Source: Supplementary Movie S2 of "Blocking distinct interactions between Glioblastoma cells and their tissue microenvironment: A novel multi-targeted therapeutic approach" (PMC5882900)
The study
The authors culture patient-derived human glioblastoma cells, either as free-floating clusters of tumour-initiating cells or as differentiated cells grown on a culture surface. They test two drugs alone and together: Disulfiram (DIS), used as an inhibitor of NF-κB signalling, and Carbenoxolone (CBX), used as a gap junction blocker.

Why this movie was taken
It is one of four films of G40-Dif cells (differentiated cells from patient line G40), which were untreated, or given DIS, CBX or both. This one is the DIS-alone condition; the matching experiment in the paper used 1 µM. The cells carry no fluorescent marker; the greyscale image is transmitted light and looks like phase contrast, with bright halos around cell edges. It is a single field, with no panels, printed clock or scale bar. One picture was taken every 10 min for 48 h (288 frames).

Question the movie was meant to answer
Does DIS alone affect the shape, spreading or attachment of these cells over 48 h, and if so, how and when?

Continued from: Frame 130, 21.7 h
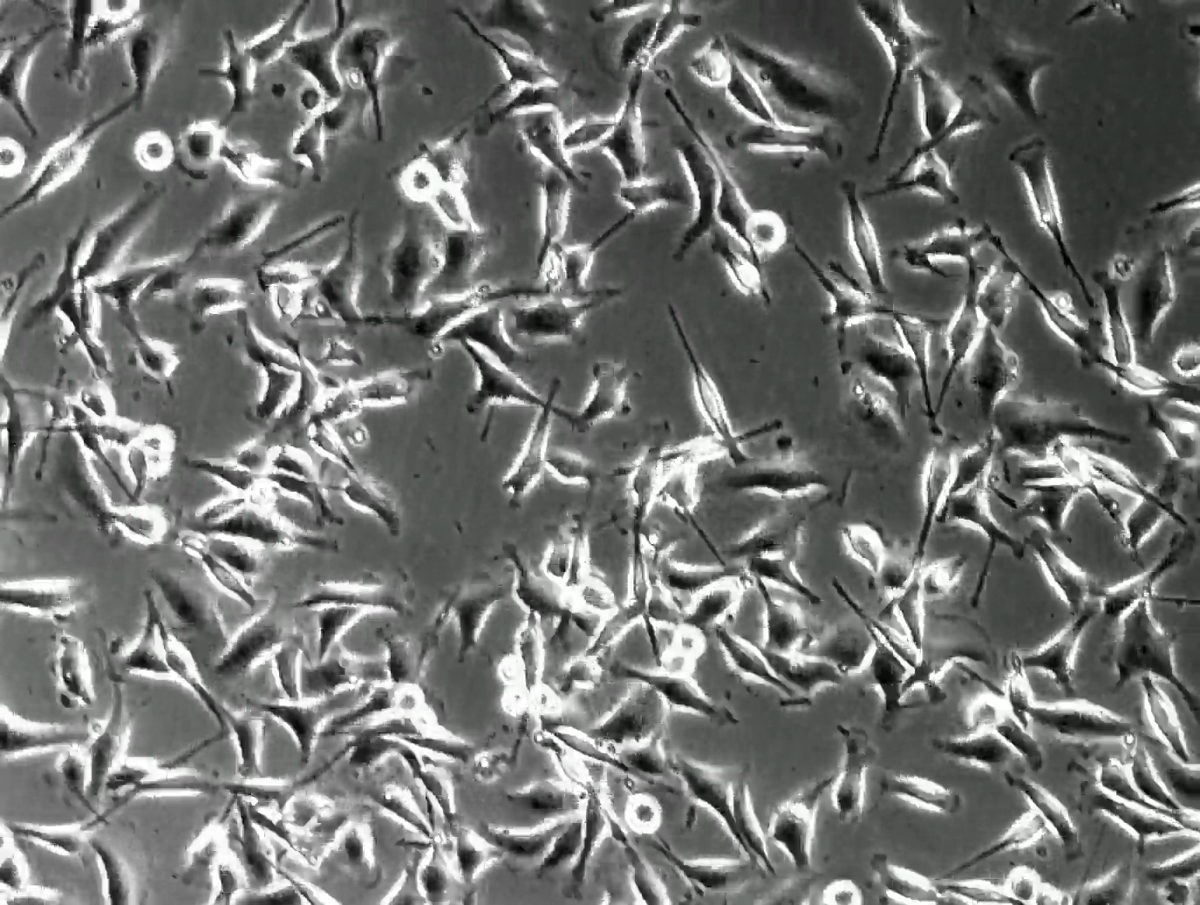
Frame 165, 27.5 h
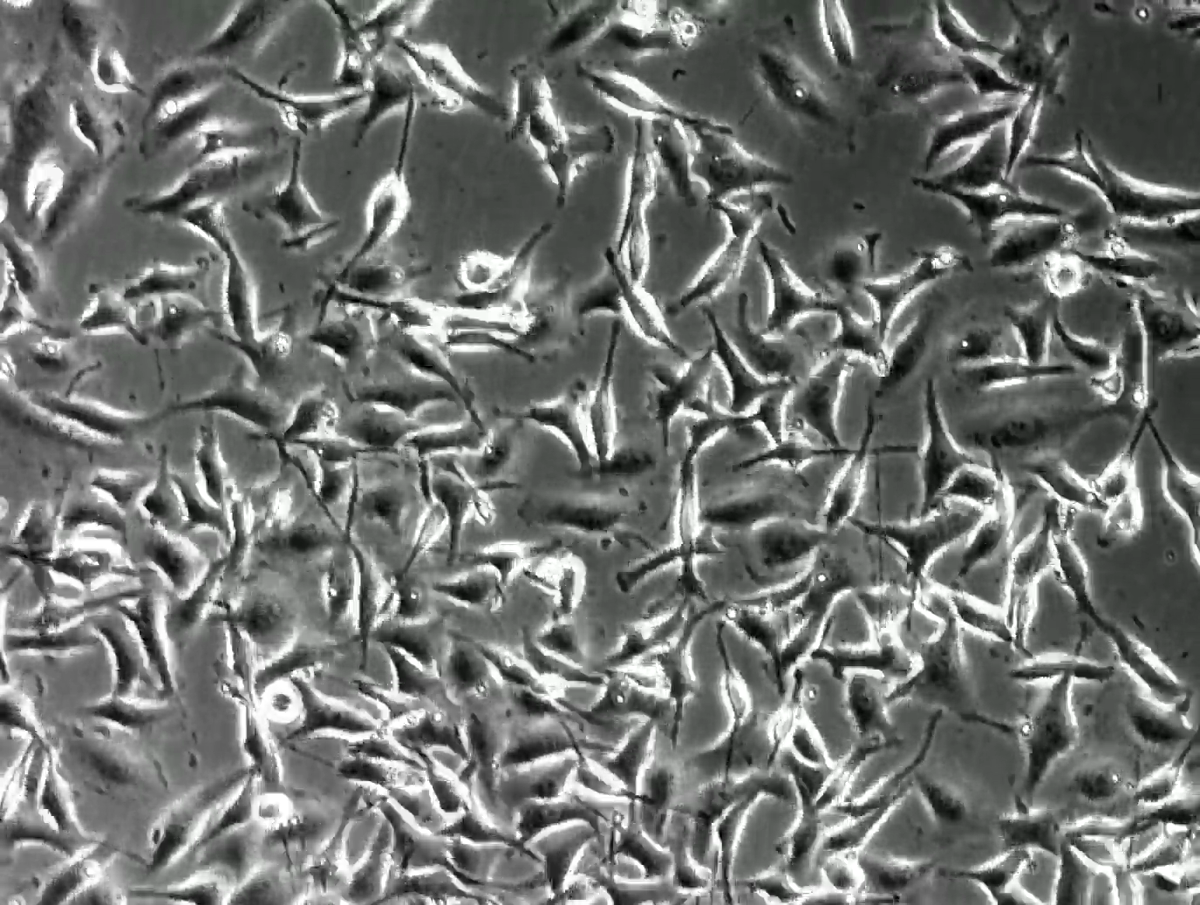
The cells spread out and fill much of the open ground, so more than a day of DIS has not stopped net adhesion or, apparently, population growth. They cover about 66% of the field by 27 h, the same as the untreated cells at that time. Spheres drop from many at 21.7 h to a few by 26.5-27.5 h, while the central clearing fills and the lower half packs into a near-continuous layer. Daughters of the recent divisions probably respread, with migration from outside the view also possible. More cells are flat and dark with weak halos, implying thinner, broader bodies; a broad cell at the right keeps its place and stays widely spread. Others keep straight processes, so spindle and flat shapes coexist.

The two long-rounded cells near the top end their rounding in this interval. The left one turns lobed at about 22.9 h and flattened cells replace it by 23.2 h, some seven hours after it rounded. At the right-hand site a sphere persists until 26.9 h, lobed and blebbing for about 20 min near 25 h, and spread cells occupy the place by 27.1 h. Both may therefore have left a prolonged mitosis and respread, although contacts with neighbours blur whether they divided. Another bright cell near the upper edge turns knobbly by 24.5 h and then shrinks, suggesting death. Such losses look sporadic.

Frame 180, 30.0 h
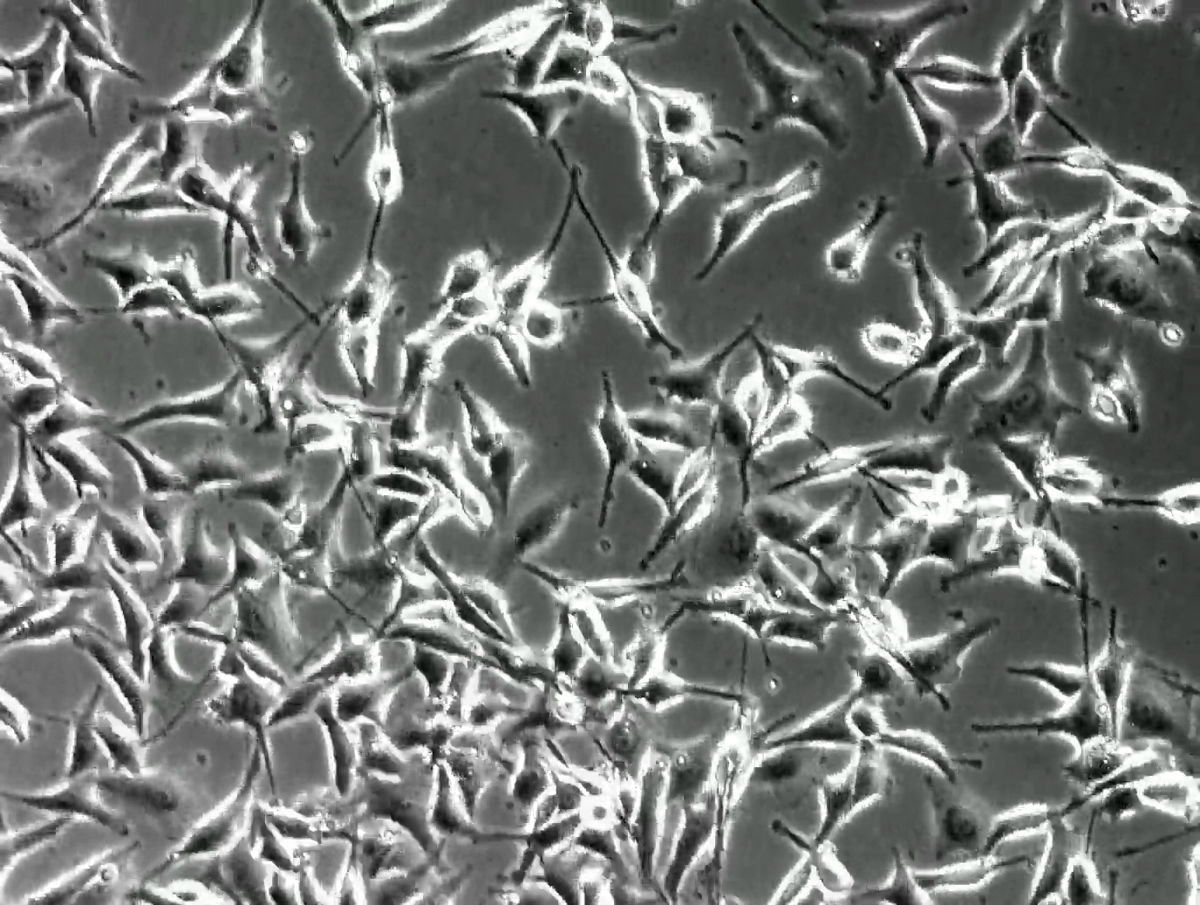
The cells pull in and bundle together, partly undoing the spreading seen at 27.5 h while staying attached. The change is fastest between about 27.9 and 28.9 h: the broad cell on the right draws in its long ends to become a compact, several-armed polygon, then holds that shape to 30 h. Many flat neighbours give way to slimmer, brighter-edged cells, and clearings reopen in the upper half as cells gather into cords. Actomyosin tension outpacing adhesion at the cell margins would produce this. The cells also begin to move less from one frame to the next.

Anchorage persists at some tips. Two thin processes meet in an inverted V by about 28.5 h and still do at 30 h, so some contacts outlast the brief chain seen early on.

More bodies bulge or become ovoid, some with a remaining tail, which suggests partial retraction more than mitosis. Unlike the shortening at 13 h, this change halts the gain in covered ground, at about 69% of the field, and has not reversed within an hour. The untreated cells keep gaining ground over the same hours and stay as mobile as before, so crowding alone is a poor explanation and a delayed DIS effect the better one, though each condition is a single field.

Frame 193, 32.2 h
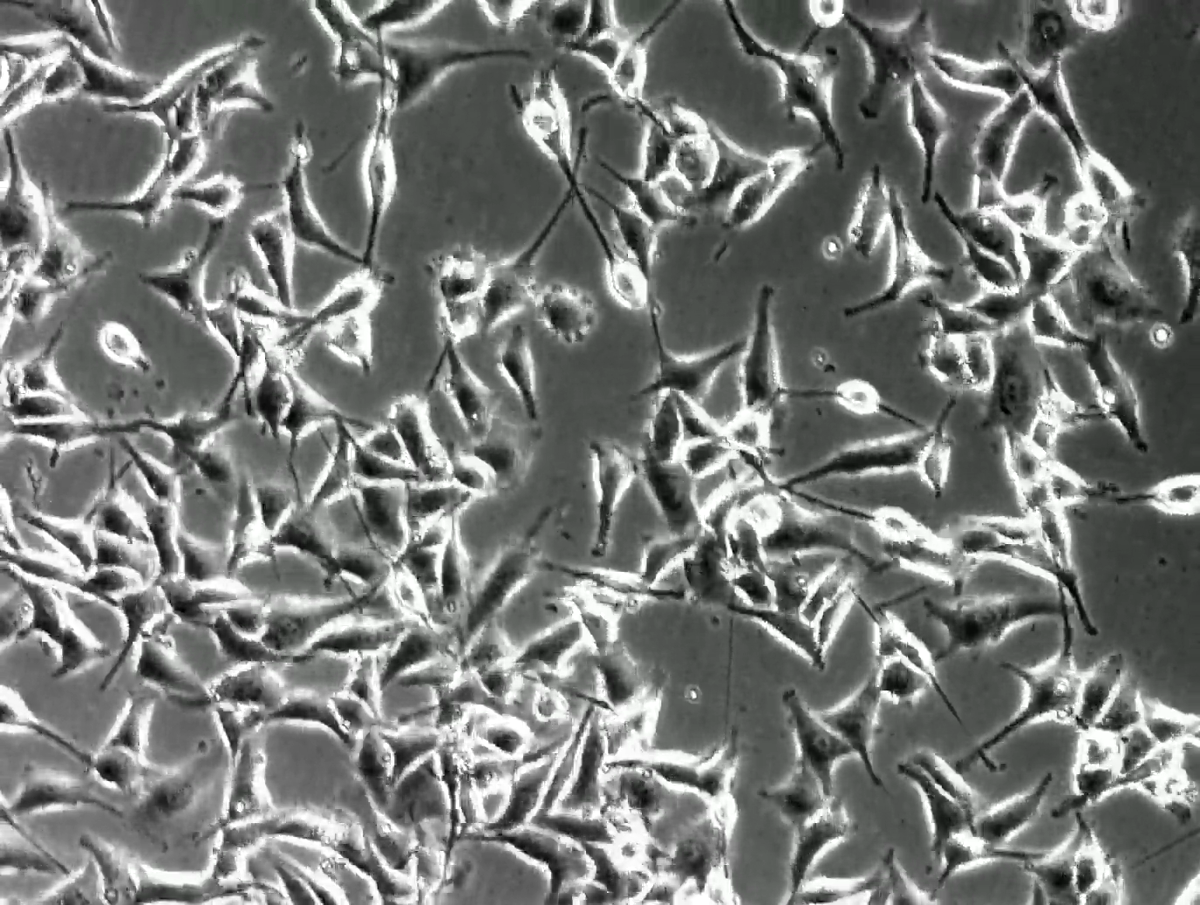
The cells keep drawing in, and some probably divide. This contraction outlasts the shortening at 13 h: the broad cell on the right loses most of its arms by 31.2 h and stays a flat, compact oblong, and new gaps open in the lower layer. Covered ground falls slightly while the untreated cells still gain it, and movement between frames keeps slowing. Adhesion persists at the tips, though. Right of centre, one spindle rounds its body between 30.7 and 31.2 h but remains anchored by a thin process at each end, as expected if tension gathers the body faster than distal adhesions release. The inverted V becomes a crossing X by 31.6 h, so those processes can slide past one another or overlap.

Near the broad cell, a sphere at 30.4 h becomes stacked spheres by about 30.8 h and a small spindle by 32.2 h, a plausible division. A touching pair beside it at 31.6 h has a different origin: two neighbours come together, so pairs are no longer safe evidence of mitosis.

Left of the central clearing, a cell still round at 31.2 h flattens by 31.4 h into a low, dark body ringed by small dark spots and stays so to 32.2 h, and a neighbour's edge turns ragged. Partial respreading fits this better than apoptotic blebbing, which would normally leave bright, bulging blebs.

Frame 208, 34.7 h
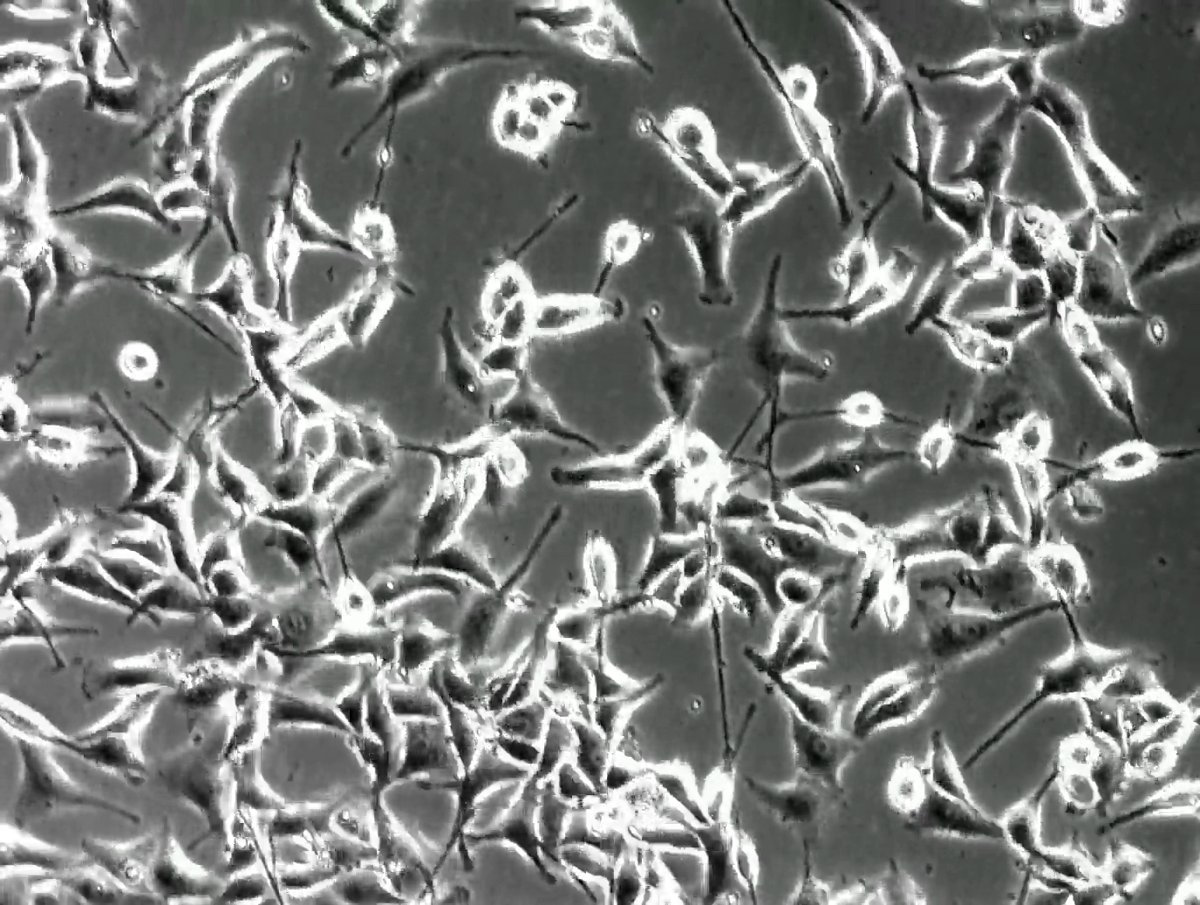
The cells keep gathering into ropes and clumps, but several regain polarity. The partly spread cell left of the central clearing does not hold its ground: it rounds up again by 32.6 h and is a smooth sphere by 33.1 h. An elongated cell lies there by 34.7 h, so it may have respread a second time, although contacts with neighbours make identities uncertain. Early apoptosis is therefore unlikely; adhesion that forms and fails fits better. In the clearing, a spindle becomes star-shaped between 33.1 and 33.9 h, so adhered cells can still sprout arms under DIS.

The crossing X comes apart by about 33.6 h. Its lower body stays rounded on a short stalk, while its upper body becomes part of a lobed cluster. A separate round cell drifts up to that cluster and joins it by 34.7 h, so clumping of rounded cells builds at least part of it. Another rounded spindle remains tethered at both ends through 34.7 h, so distal adhesions have resisted tension for over three hours. A separate sphere on the left loses its tail and stays undivided, suggesting local loss of adhesion.

The untreated cells meanwhile stay spread and cover about 75% of the field against 62% here, which favours a DIS effect.

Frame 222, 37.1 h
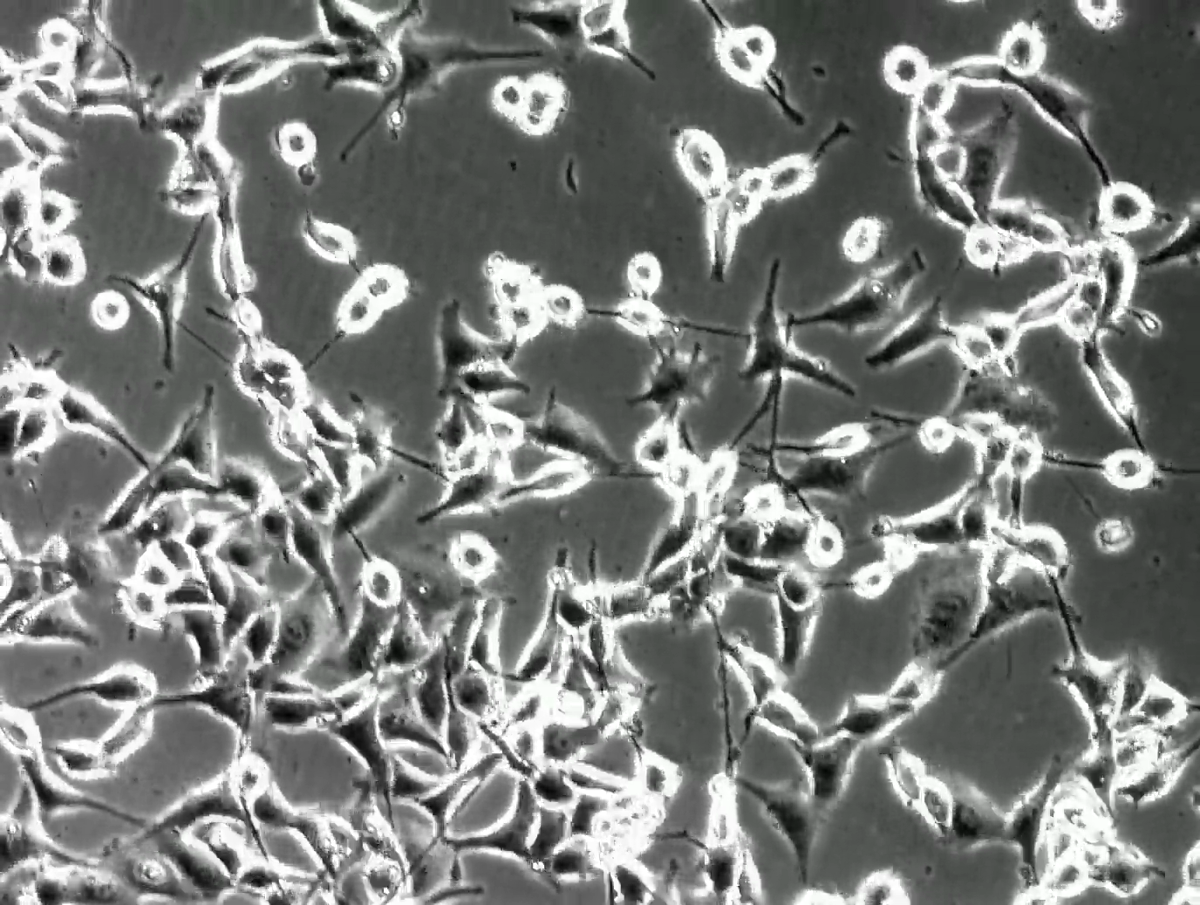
The cells give up spread contacts faster than they make new ones, and the rounding begun near 28 h now reaches more of the upper culture. In the upper-left clearing a long, upright cell and a second cell touching its side part company after 35.9 h: the upright one shortens toward its upper end and is a sphere by about 36.8 h, while the other draws down to a teardrop by 37.1 h. Cords become beaded, and a star-shaped neighbour in the middle shrinks to a spiky remnant shape, as expected when a contracting edge leaves retraction fibres.

The lobed cluster near the top becomes smoother but has not respread for about three hours, as expected for clumped rounded cells and not for daughters leaving mitosis. The lone left sphere drifts undivided, so it is probably barely attached.

Adhesion is weakened, not abolished: the four-armed cell keeps its arms, one tethered oval lengthens again by 37.1 h, and a broad cell at the right spreads. The lower-left layer is still mostly flat. The untreated cells are denser by now, covering about 76% of the field against 58% here, and remain spread and mobile. Crowding therefore does not explain the rounding and nutrient loss explains it poorly, so late DIS toxicity gains weight.

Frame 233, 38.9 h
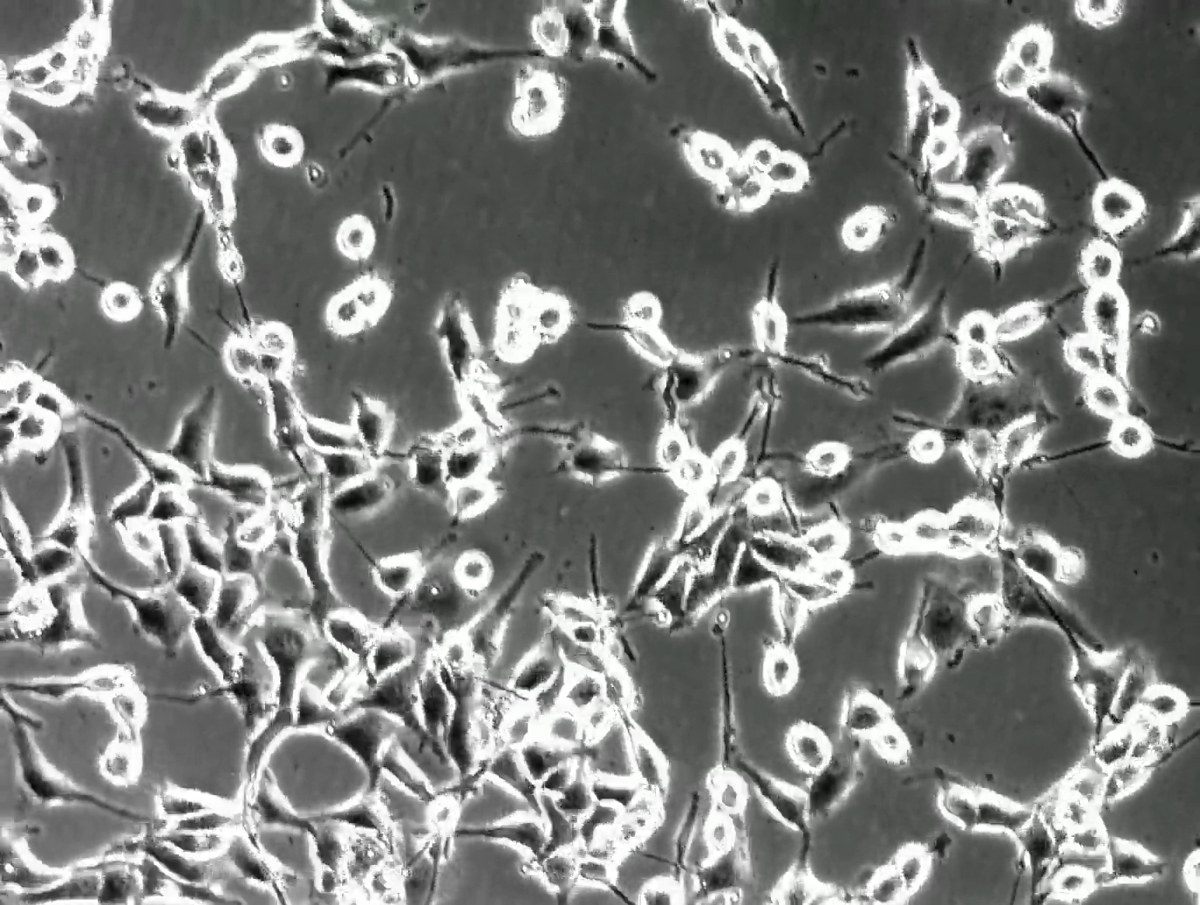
The cells lose spread contact faster now, and the retraction reaches cells that had resisted it. The four-armed cell narrows from about 37.8 h, and by 38.9 h its body is a bright oval, with thin, beaded arms left along their old paths. Contractile tension is probably emptying cytoplasm into the body while the tips stay stuck. The cord at the right rounds into a string of spheres by 38.6 h, so its cells stay joined or crowded together as their substrate contact shrinks. The teardrop in the upper-left clearing becomes a sphere by 37.8 h, and a loose sphere at the right drifts against a neighbour.

The broad cell at the right, which I cited as spreading, contracts again. So many cells rounding within two hours, few of them visibly dividing, favours weakened adhesion over mitosis. Still, two dark spindles stay flat and polarised, and a rounded pair near the top elongates, so some cells can respread. The untreated and CBX cells show no such rounding at this age, so late DIS toxicity is the likeliest cause; a fault confined to this well cannot be excluded from one field.

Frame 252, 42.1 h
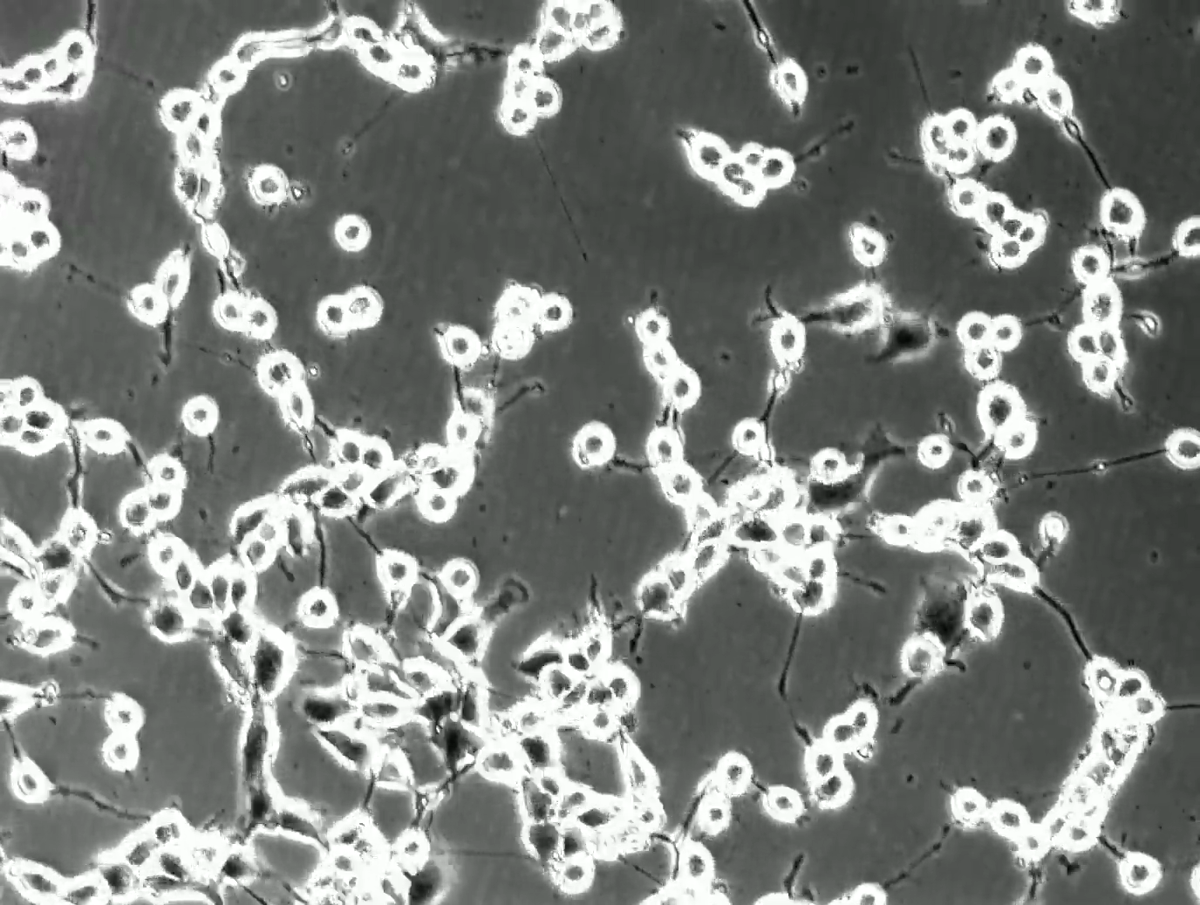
The cells now lose spread contact across nearly the whole culture, including the crowded lower-left layer that had stayed flattest. That layer gives way steadily from about 39.5 h, its covered ground falling from 73% to 61% by 42 h: a wedge-shaped cell at its upper edge becomes a sphere by 41.1 h with only a thin tail left, and the sheet breaks into beaded chains. Contacts between neighbours seem to outlast broad substrate contact, while retraction fibres still tether many bodies. Weakened integrin adhesion under continuing actomyosin tension would explain this. Movement between frames is fading too, so the cells round up largely in place.

At the left, a long cell rounds up beside an existing sphere to make a stacked pair by about 41.3 h, one more pair that is not a division. Most spheres remain smooth and phase-bright, favouring rounding over lysis, although early apoptosis is possible.

The two dark spindles I cited as resistant also contract by 41.6 h. A few flat cells remain, including the broad one at the right. The untreated cells cover about 77% of the field and are still spread at this time, against 43% here, so the sustained loss strengthens late DIS toxicity over a general failure of the culture.

